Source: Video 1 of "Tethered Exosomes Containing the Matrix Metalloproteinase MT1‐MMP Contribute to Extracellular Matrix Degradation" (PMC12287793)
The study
The authors use cultured MDA-MB-231 cells, a human triple-negative breast cancer line, to ask how the transmembrane matrix-cutting protease MT1-MMP is trafficked through endosomes and to the cell surface, and what the surface protein tetherin does in this.

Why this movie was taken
It compares three reporters in living wild-type cells by TIRF microscopy, which images a thin layer next to the glass. Each protein carries pHluorin, a pH-sensitive fluorescent tag that is dim in acidic compartments and brighter at neutral pH, such as outside the cell. Left: CD63-pHluorin (CD63 marks multivesicular and late endosomes). Middle: VAMP-2-pHluorin (a SNARE protein that inserts in the plasma membrane when a compartment fuses with it). Right: MT1-MMP-pHluorin. The panels show different cells, in greyscale. Cells were transfected and kept at 37°C in culture medium; no drug is mentioned for this movie. Acquisition was at 2 or 3 Hz according to the methods; the printed clock runs from 00:00:00 to 00:02:14 over 450 frames. Scale bar 10 µm.

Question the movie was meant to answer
Does each reporter show sudden local changes in fluorescence at the cell surface, how long do they last, and how do the three reporters compare?

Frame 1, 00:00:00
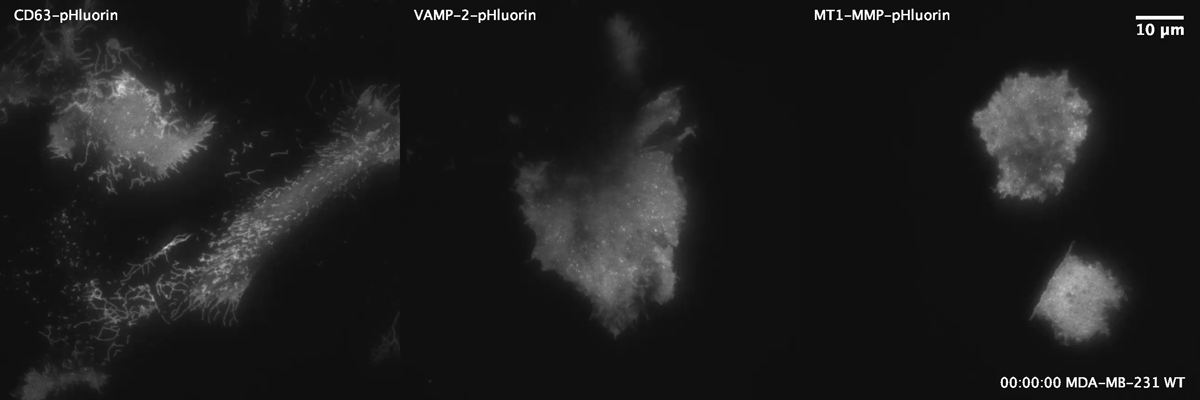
These breast cancer cells move membrane proteins between acidic endosomes and the plasma membrane, and each reporter should brighten when its compartment opens to the neutral medium. When a multivesicular endosome fuses with the surface, its limiting membrane joins the plasma membrane and its internal vesicles can leave as exosomes. CD63 can travel in both membranes, VAMP-2 marks vesicle fusion more generally, and MT1-MMP is the protease whose delivery lets the cell cut matrix. In other cells, a flash that fades within seconds fits cargo spreading sideways into the membrane, while a lasting one suggests cargo held in place, for instance exosomes that stay attached. The movie can test which behaviour MT1-MMP shares.

All three reporters already have a pool at neutral pH, because the adherent undersides glow before any event can be scored. CD63 also fills thin, hair-like protrusions, and its short strands and specks on the glass beyond the cells are probably retraction fibres or shed membrane. VAMP-2 spreads across a broad, ragged-edged footprint with scattered puncta, perhaps endocytic clusters, near-neutral vesicles or recent fusions. MT1-MMP covers two compact footprints with a fine, uneven texture. One frame cannot tell a new fusion from a stable spot, so this is the baseline.

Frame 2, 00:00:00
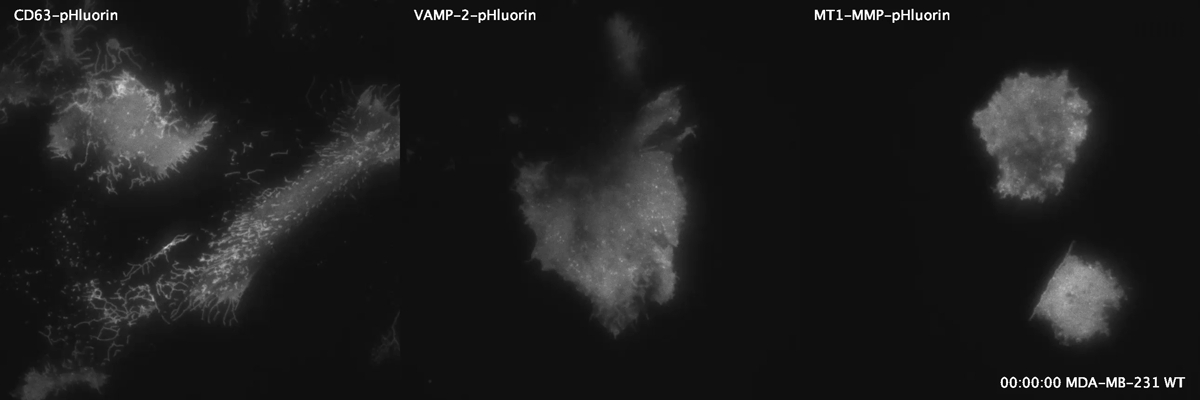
None of the three reporters shows a clear fusion event in this interval, which is under a second on the printed clock. The MT1-MMP cell keeps the same ragged margin, brighter peripheral lobes and small puncta, and the slight shifts in punctum brightness are no larger than flicker.

This pause does show how the existing MT1-MMP pool is arranged. The protease is richer in patches at the cell's edge than in the dimmer region nearer the middle. Those patches could be local clusters or folded membrane, or simply places where the underside lies closer to the glass, since TIRF dims membrane that lifts away. Puncta that persist between these two frames need not be new deliveries; they may be clustered surface protease or near-neutral vesicles beneath the membrane. A sudden rise above this stable pattern would be needed to argue for a fusion.

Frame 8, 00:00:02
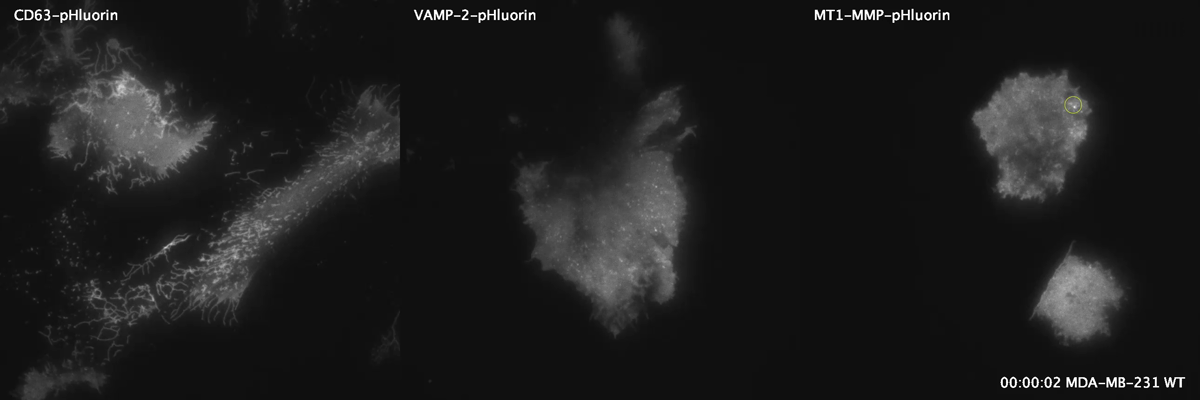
The upper MT1-MMP cell has probably just opened an acidic, protease-carrying compartment to the medium. Near its outer edge, in one of the protease-rich peripheral patches, a small punctum jumps well above its surroundings within a single frame, about a third of a second. The authors' circle already marks the spot two frames earlier, while it still looks ordinary, so the circle itself does not date the event.

An abrupt rise suits pHluorin losing its acid quenching as a fusion pore opens and protons escape. A near-neutral vesicle moving into the TIRF layer could also look sudden, and this one frame cannot exclude that. Nor can it tell whether the MT1-MMP is in the compartment's limiting membrane or on its internal vesicles; whether the spot spreads, fades or stays put will help.

The other two reporters have each probably fused a compartment already, without a circle. In the upper CD63 cell a compact punctum appears within one frame at about 1 s and is still bright and compact at 2 s. In the VAMP-2 cell a small spot at about 1 s turns into a diffuse cloud over the next two frames and is nearly gone by 2 s, which looks like VAMP-2 spreading sideways through the plasma membrane.

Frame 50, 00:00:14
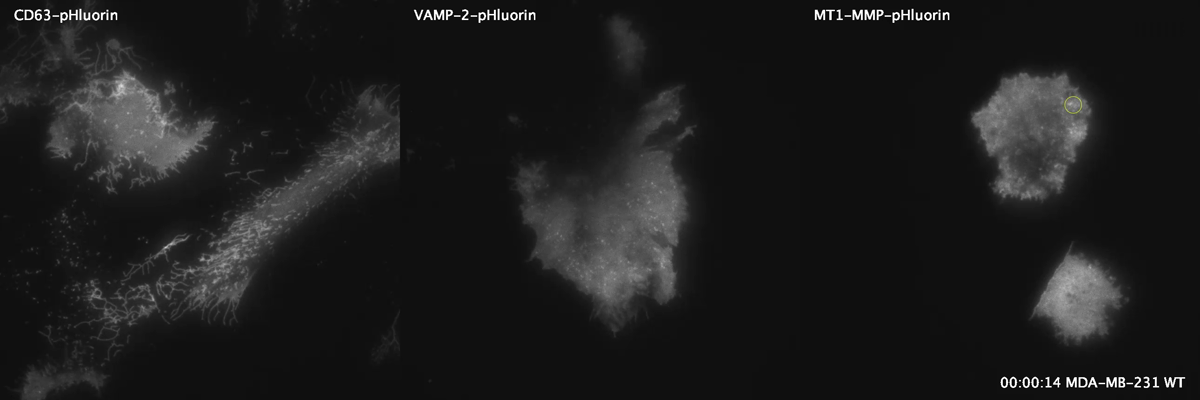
The flash in the upper MT1-MMP cell is brief. The circled punctum loses half its excess brightness in about 1 s and is close to its surroundings by about 4 s after it appeared, while a weaker neighbour inside the circle lingers. Such quick loss suits MT1-MMP in a compartment's limiting membrane spreading sideways into the plasma membrane after fusion. Reacidification after the pore recloses, or the compartment leaving the TIRF layer, could also dim it. Protease held on attached exosomes would be expected to stay bright longer.

The next peripheral lobe of the same cell probably receives a second delivery. A compact punctum jumps there at about 8 s, loses half its excess within about 1 s and gives way to a broader glow that leaves the lobe slightly raised. Spreading protease would do this, although the lobe pressing closer to the glass may add to the slower part.

The upper CD63 cell adds at least four small puncta, at about 3, 4, 9 and 10 s, each rising within a frame or two. They stay compact and fade over several seconds, so CD63 disperses less readily than the MT1-MMP in these two flashes. In the VAMP-2 cell an elongated spot brightens below the lateral cleft at 13 s and is still present at 14 s; its shape makes a membrane fold as likely as a fusion.

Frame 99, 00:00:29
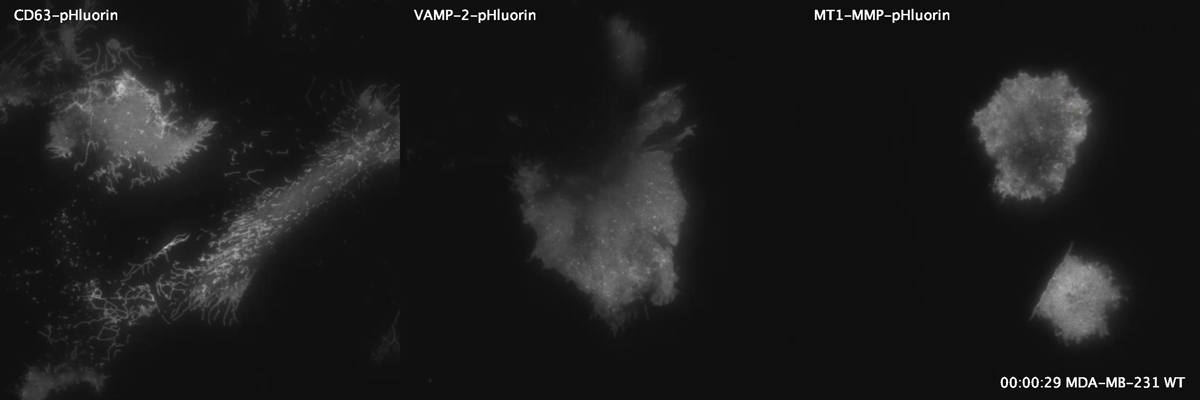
The VAMP-2 cell fuses at least three probable acidic vesicles with its underside in this interval. At the spot the authors circle, well inside the margin, a compact punctum appears within a frame at 18 s, stays near its peak for about 3 s, is down to roughly half by 22 s and is close to background a couple of seconds later. Two uncircled flashes, one near that site at 22 s and one toward the lateral margin above the cleft at 26 s, are much shorter: each leaves a spreading haze and is gone in about a second. The haze suits VAMP-2 in the limiting membrane diffusing into the plasma membrane. The slower circled event might be a pore or patch that delays this escape, or a larger compartment.

The upper MT1-MMP cell also delivers protease again. A compact punctum jumps at its outer edge at 24 s, between the circled site and the neighbouring lobe, loses half its excess in about 2 s and is near its surroundings by the end of the interval. That is longer than the two short VAMP-2 flashes, yet still a matter of seconds. The two proteins are in different cells, so a shared vesicle cannot be inferred.

CD63 shows no comparably strong new flash here. Most other VAMP-2 puncta persist with small fluctuations, so they are more likely surface clusters or near-neutral vesicles than new fusions.

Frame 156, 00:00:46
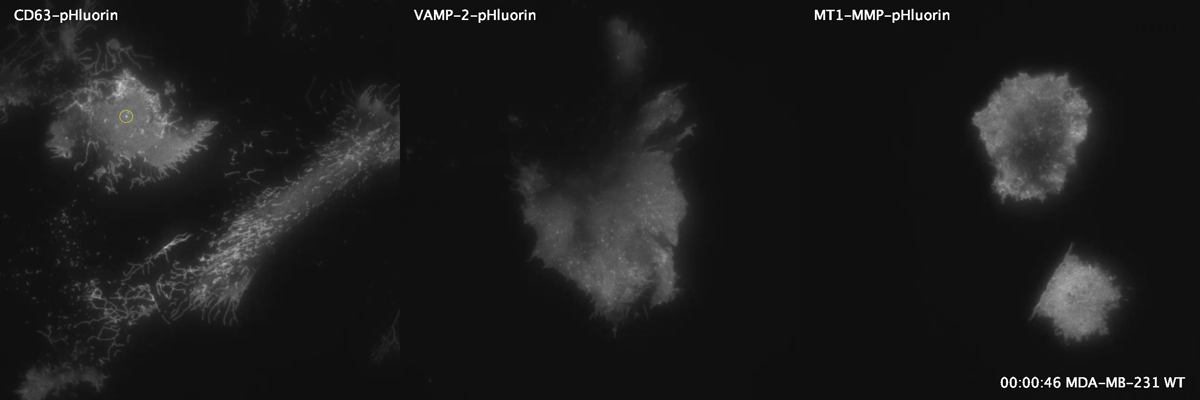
The upper CD63 cell has just opened an endosome at its underside. In its interior, away from the hairy margin, a punctum jumps within one frame at 46 s from no excess to clear excess. The authors' circle appears two frames before the jump, and the new spot lies beside a weaker, older CD63 punctum within the same circle, which makes the rise easy to miss by eye. So abrupt a rise suits acid quenching being lost at fusion; how long the spot then stays bright will test whether CD63 disperses or is held in place, perhaps on attached exosomes.

The peripheral lobe of the upper MT1-MMP cell, which flashed earlier, flashes again. A compact punctum jumps there at 38 s and loses half its excess in nearly 3 s, on top of a broad rise of the whole lobe that starts before it, peaks at about 40 to 42 s and partly subsides by 46 s. Two abrupt puncta in one lobe favour repeated protease delivery to that place; the slower, broader rise more likely adds membrane pressing on the glass. The lower MT1-MMP cell shows one weaker, brief flash at 31 s.

VAMP-2 fuses too: two neighbouring spots in the upper part of the cell brighten together at 36 s and vanish within about a second, short enough to be skipped by sparser viewing.

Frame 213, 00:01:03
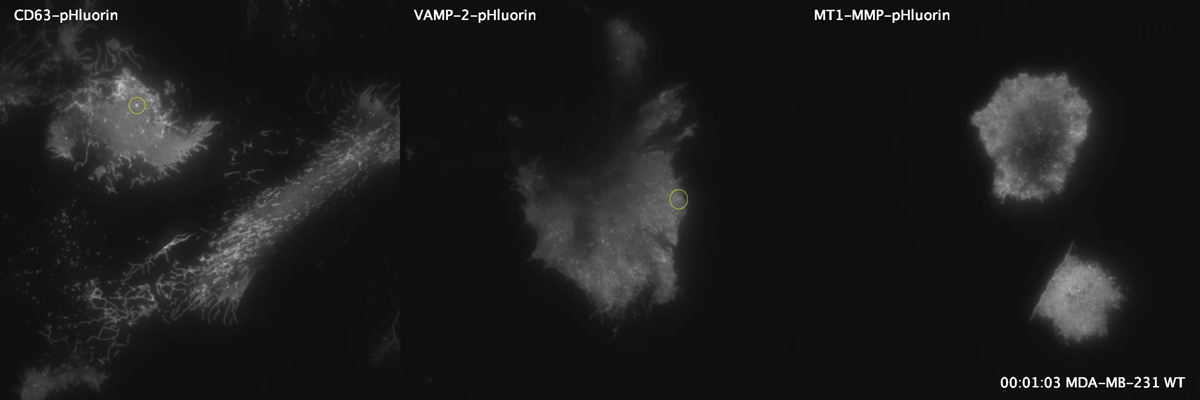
The upper CD63 cell fuses two more endosomes with its underside, and the three events behave differently. The first circled spot, which jumped at 46 s, loses half its excess in about 2 s but leaves a weaker remnant that can still be made out at 63 s. At the second circled site nearby, a brighter punctum jumps within one frame at 53 s and holds at least three quarters of its peak for the ten seconds to 63 s, without widening. A third, uncircled punctum appears farther toward the margin at 55 s and fades by half in under 3 s.

The long one suits CD63 staying on tethered or trapped exosomes. The brief ones suit CD63 leaving in the limiting membrane, or exosomes drifting away. One reporter and one cell thus give both behaviours, so lifetime alone does not define the compartment.

The VAMP-2 cell makes its brightest flash so far. At its lateral margin, inside the circle, a punctum jumps at 62 s, peaks in one frame, blurs outward and has nearly returned to its surroundings by 63 s. A vesicle collapsing into the plasma membrane and releasing VAMP-2 sideways fits this well. Another brief VAMP-2 spot appears in the interior at 57 s.

In the upper MT1-MMP cell, a small spot beside the often-active lobe flashes at 48 s and halves in about 1.5 s.

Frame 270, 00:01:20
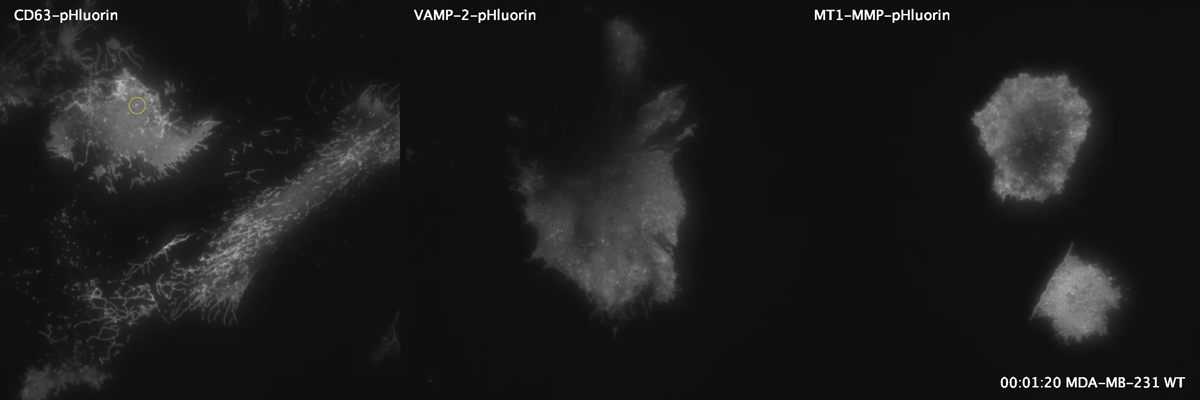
The second circled CD63 site is still losing its cargo slowly. Its punctum keeps about two fifths of its peak excess at 80 s, some 27 s after it opened, and has not spread. A slow decline suits some CD63 being held where the endosome opened, probably on exosomes trapped beneath the cell. Bleaching cannot explain most of the fall, because the CD63 over the same cell dims by only a few per cent; slow reacidification or movement away from the glass remain possible. In HeLa cells, CD63-pHluorin fusions lasted 107 s on average against 2 s for VAMP-2 (PMC5839777), so persistence of this order is not unusual.

The same cell probably fuses two more endosomes. A compact punctum appears toward the hairy margin at 71 s and halves in about 3 s, and a weaker one appears near the upper edge at 73 s and lasts through the interval.

The upper MT1-MMP cell delivers protease at a new place: a bright punctum jumps near its outer margin at 65 s, halves in about 2 s and is near its surroundings by about 74 s. It therefore decays faster than the lasting CD63 spot, but not instantly.

The circled VAMP-2 flash at the lateral margin is over, and its circle goes at 65 s. VAMP-2 shows no strong new flash, while a punctum in the cell's interior persists throughout, as expected of a stable cluster.

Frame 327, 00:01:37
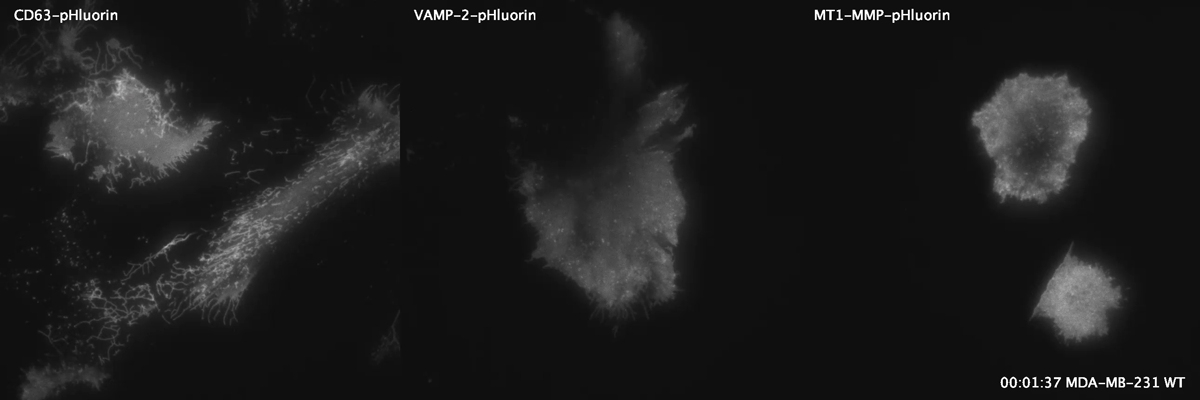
The VAMP-2 cell fuses at least three more acidic vesicles with its underside, each opening and dispersing within about a second. One appears in the upper part of the cell near the lateral margin at 89 s, another lower down between there and the cleft at 91 s, and one or two more beside the cleft at 94 to 95 s. The spots lose half their excess in two or three frames, roughly half a second to a second, and the first blurs outward as it fades. This fits VAMP-2 leaving by lateral diffusion better than a vesicle that merely dips into the TIRF layer, which should dim without widening.

CD63 is slower. Another small punctum appears in the upper cell near the earlier circled sites at 85 s and takes about 5 s to halve. A bright patch among the strands of the elongated cell rises at 94 s, but there a strand settling on the glass is as likely. The long-lived second circled site still carries about a third of its peak excess at 97 s, more than 40 s after it opened. The lasting puncta beside it show how such remnants could build up a stable surface pattern.

MT1-MMP gives one small flash in the peripheral zone of the upper cell at 90 s, halving in about 1.5 s, and no strong one.

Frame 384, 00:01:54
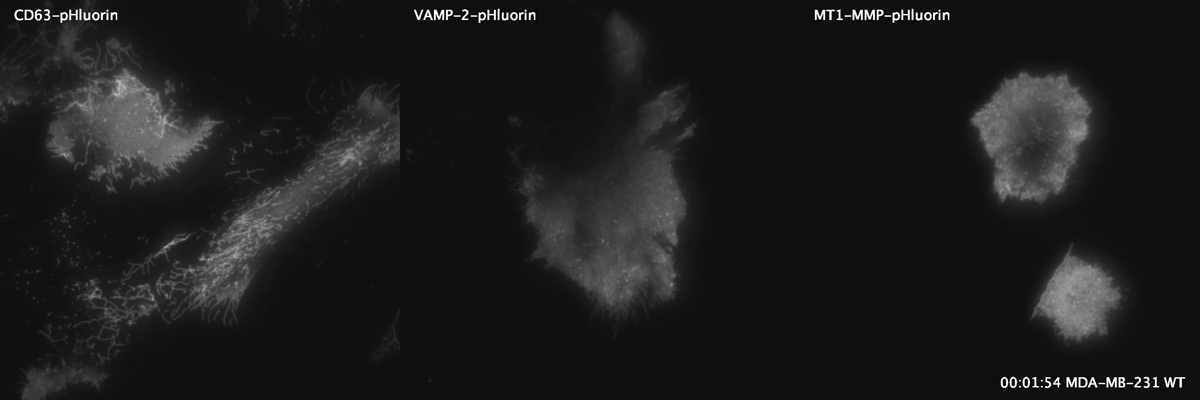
The upper MT1-MMP cell makes another clear delivery. A punctum near the outer margin jumps within a frame at 99 s, loses half its excess in about 1.5 s and is near its surroundings about 5 s later. It lies within half a micrometre of the place that flashed at 65 s, so this stretch of margin may be a favoured delivery site, though two events could coincide by chance. Short, elongated patches along the side of the lower lobe brighten at about 106 to 110 s and then ease. Their shape and place beside the ragged edge fit membrane folding or pressing against the glass at least as well as fusion. A faint, thin process also shows just beyond that margin late in the interval, probably a filopodium or fibre settling into the TIRF layer, so the edge is moving. The puncta over the dim centre persist, which supports lasting clusters or near-neutral vesicles rather than fresh deliveries.

The VAMP-2 cell continues to fuse vesicles, with compact flashes in its interior at 98, 101 and 107 s. The last spreads visibly as it fades, and all halve in under 2 s. In the upper CD63 cell a punctum jumps at the edge of its side lobe at 108 s and halves in just under 2 s. Brief CD63 flashes therefore occur too, and the reporters differ in their usual persistence rather than absolutely.

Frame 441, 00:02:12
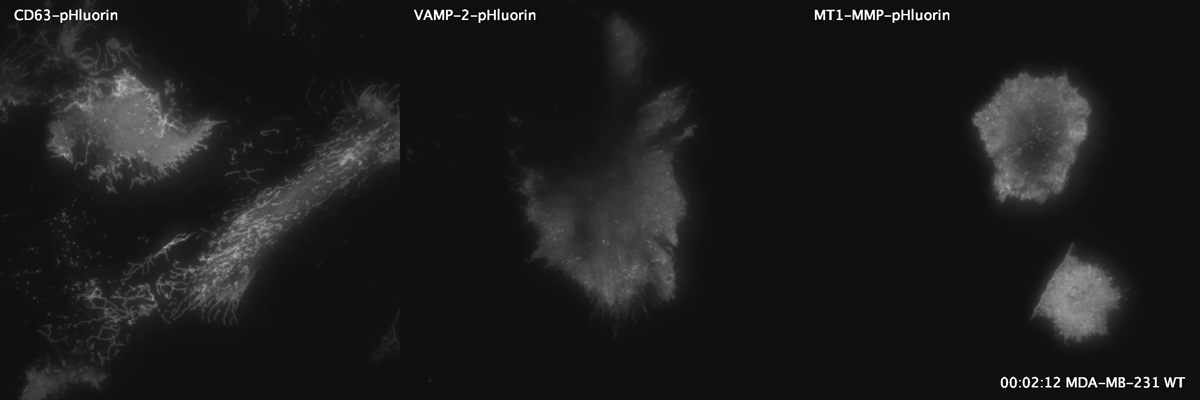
The VAMP-2 cell is the most active in these 18 s, with further probable fusions near its margins. Compact spots jump near the upper lateral margin at about 118 s, at the opposite edge of the cell at 123 s and again near the upper lateral margin at 126 s. The edge flash halves in under a second and the other two in about 1.5 to 2.5 s, so VAMP-2 leaves each site quickly even though the rate varies.

CD63 adds a punctum beside the hairy lower margin of the upper cell at 120 s, fading by half in about 4 s. A weaker spot near the edge of that cell's side lobe at 122 s could be a moving protrusion instead.

The MT1-MMP cells keep their surface protease pool nearly steady, with no flash as strong as the earlier ones. Brief rises among the peripheral puncta of the upper cell at about 122 s are too close to neighbouring spots to call. Small bright spots in the lower peripheral lobe rise, fall and shift along the ragged edge, while puncta over the dim centre stay put. This suits a ruffling margin pressing unevenly on the glass, with lasting clusters or near-neutral vesicles farther in. The lower cell holds one straight, bright-edged side ending in a thin process, probably a margin under tension between adhesions.

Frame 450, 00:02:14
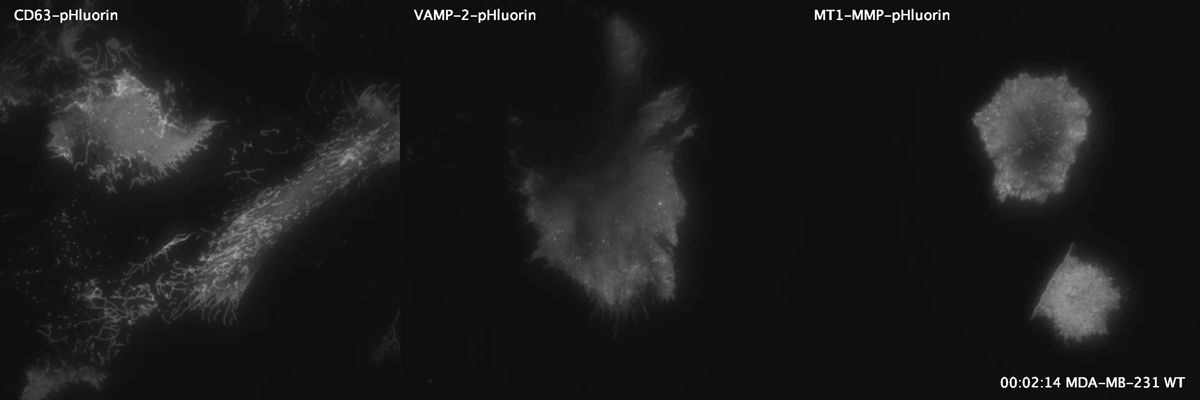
The VAMP-2 cell probably fuses one more acidic vesicle with its underside just as the recording ends. A compact punctum, absent at 132 s and not distinct at 133 s, stands out at 134 s, several micrometres inside the lateral margin and above the cleft, and remains bright in the last frame. Its rise within well under a second suits pHluorin losing its acid quenching as a pore opens, though a near-neutral vesicle arriving at the membrane could look similar. The recording stops before any decay, so this event adds to the VAMP-2 count but says nothing about lifetime.

CD63 keeps its protrusions and interior puncta, and a remnant of its long-lived circled spot, about a quarter of the peak excess, is still in place some 80 s after it opened. MT1-MMP keeps its peripheral patches, with no clear new flash. Over the whole movie VAMP-2 flashes are usually the shortest, MT1-MMP flashes last somewhat longer, and CD63 flashes fade most slowly and often leave a remnant. Because the reporters are in different cells, a shared route for MT1-MMP and VAMP-2 remains untested.

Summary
These breast cancer cells deliver membrane proteins by fusing acidic compartments with the plasma membrane, where pHluorin brightens as the lumen meets neutral medium. All three reporters also keep a lasting surface pool, so only sudden rises suggest fusion, and each reporter shows many that the authors do not circle. The upper MT1-MMP cell gives its clearest flashes near its periphery at about 2, 8, 24, 38, 65 and 99 s, each rising within a frame or two and losing half its excess in 1 to 3 s. Most VAMP-2 flashes halve in under a second while a haze spreads to about 2 µm around them; the circled ones begin at 18 s (unusually slow, about 4.5 s) and 62 s, and one starts at 134 s with its decay unrecorded. CD63 jumps at its circled sites at 46 s and 53 s. The first halves in 2 s and leaves a remnant; the second halves in 20 s and keeps about a quarter of its excess to the end. Spreading flashes fit cargo dispersing from a limiting membrane, while compact, lasting CD63 fits cargo held in place, perhaps on attached exosomes. Meanwhile the upper MT1-MMP cell's centre dims relative to its edge, and the VAMP-2 cell's lower margin thins into fibres, probably through altered contact with the glass.

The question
Yes, with limits. All three reporters show sudden local rises. Counting only strong, abrupt ones gives 17 for CD63, 22 for VAMP-2 and 21 for MT1-MMP; the same count with time reversed gives 1, 2 and 1, so the rises are not symmetric flicker. Median time to half brightness is about 3 s for CD63, 0.6 s for VAMP-2 and 1.5 s for MT1-MMP. After 10 s, CD63 typically retains about 30% of its excess, MT1-MMP 15% and VAMP-2 almost none. MT1-MMP therefore lies between the two: it spreads and fades more like VAMP-2, but more slowly. In HeLa cells, CD63 signals likewise far outlast VAMP-2 (means 107 s and 2 s; PMC5839777). CD63 is itself mixed, with several flashes halving in about 2 s. The figures come from one or two cells per reporter, different brightness thresholds for each, and some rises that may be moving protrusions or strands. Fusion was not independently separated from vesicles entering the TIRF layer. This movie has only wild-type cells, so it does not test tetherin; other work is divided, since tetherin loss releases exosomes from HeLa cells (PMC5033606) yet did not shorten CD63 signals there (PMC5839777).

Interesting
First, the upper MT1-MMP cell's centre loses about a third of its signal above background between 0 and 80 s and then levels off, while its upper rim and the neighbouring cell lose under a tenth. Bleaching alone cannot do this. The cell's middle probably lifts from the glass, though protease redistribution is possible; a second, inert membrane dye in TIRF would separate them.

Second, MT1-MMP flashes recur in two places on the same cell: one peripheral lobe at 8 and 38 s, and a spot near the outer margin at 65 and 99 s, less than half a micrometre apart. These may be preferred delivery sites. Confidence is moderate with so few events; longer recordings with a marker for adhesions or invadopodia would test it.

Third, the VAMP-2 cell's lower tip loses its broad sheet and leaves fine fibres, clear by about 65 s, while CD63 fills long hair-like structures, with specks on the glass around its cells. These could be retraction fibres and deposited vesicles; in fibrosarcoma cells, CD63 specks associated with retraction fibres were shown by electron microscopy to be small vesicles (PMC7190671). Here the origin is a guess; imaging paxillin and actin, and electron microscopy of the same sites, would test it.

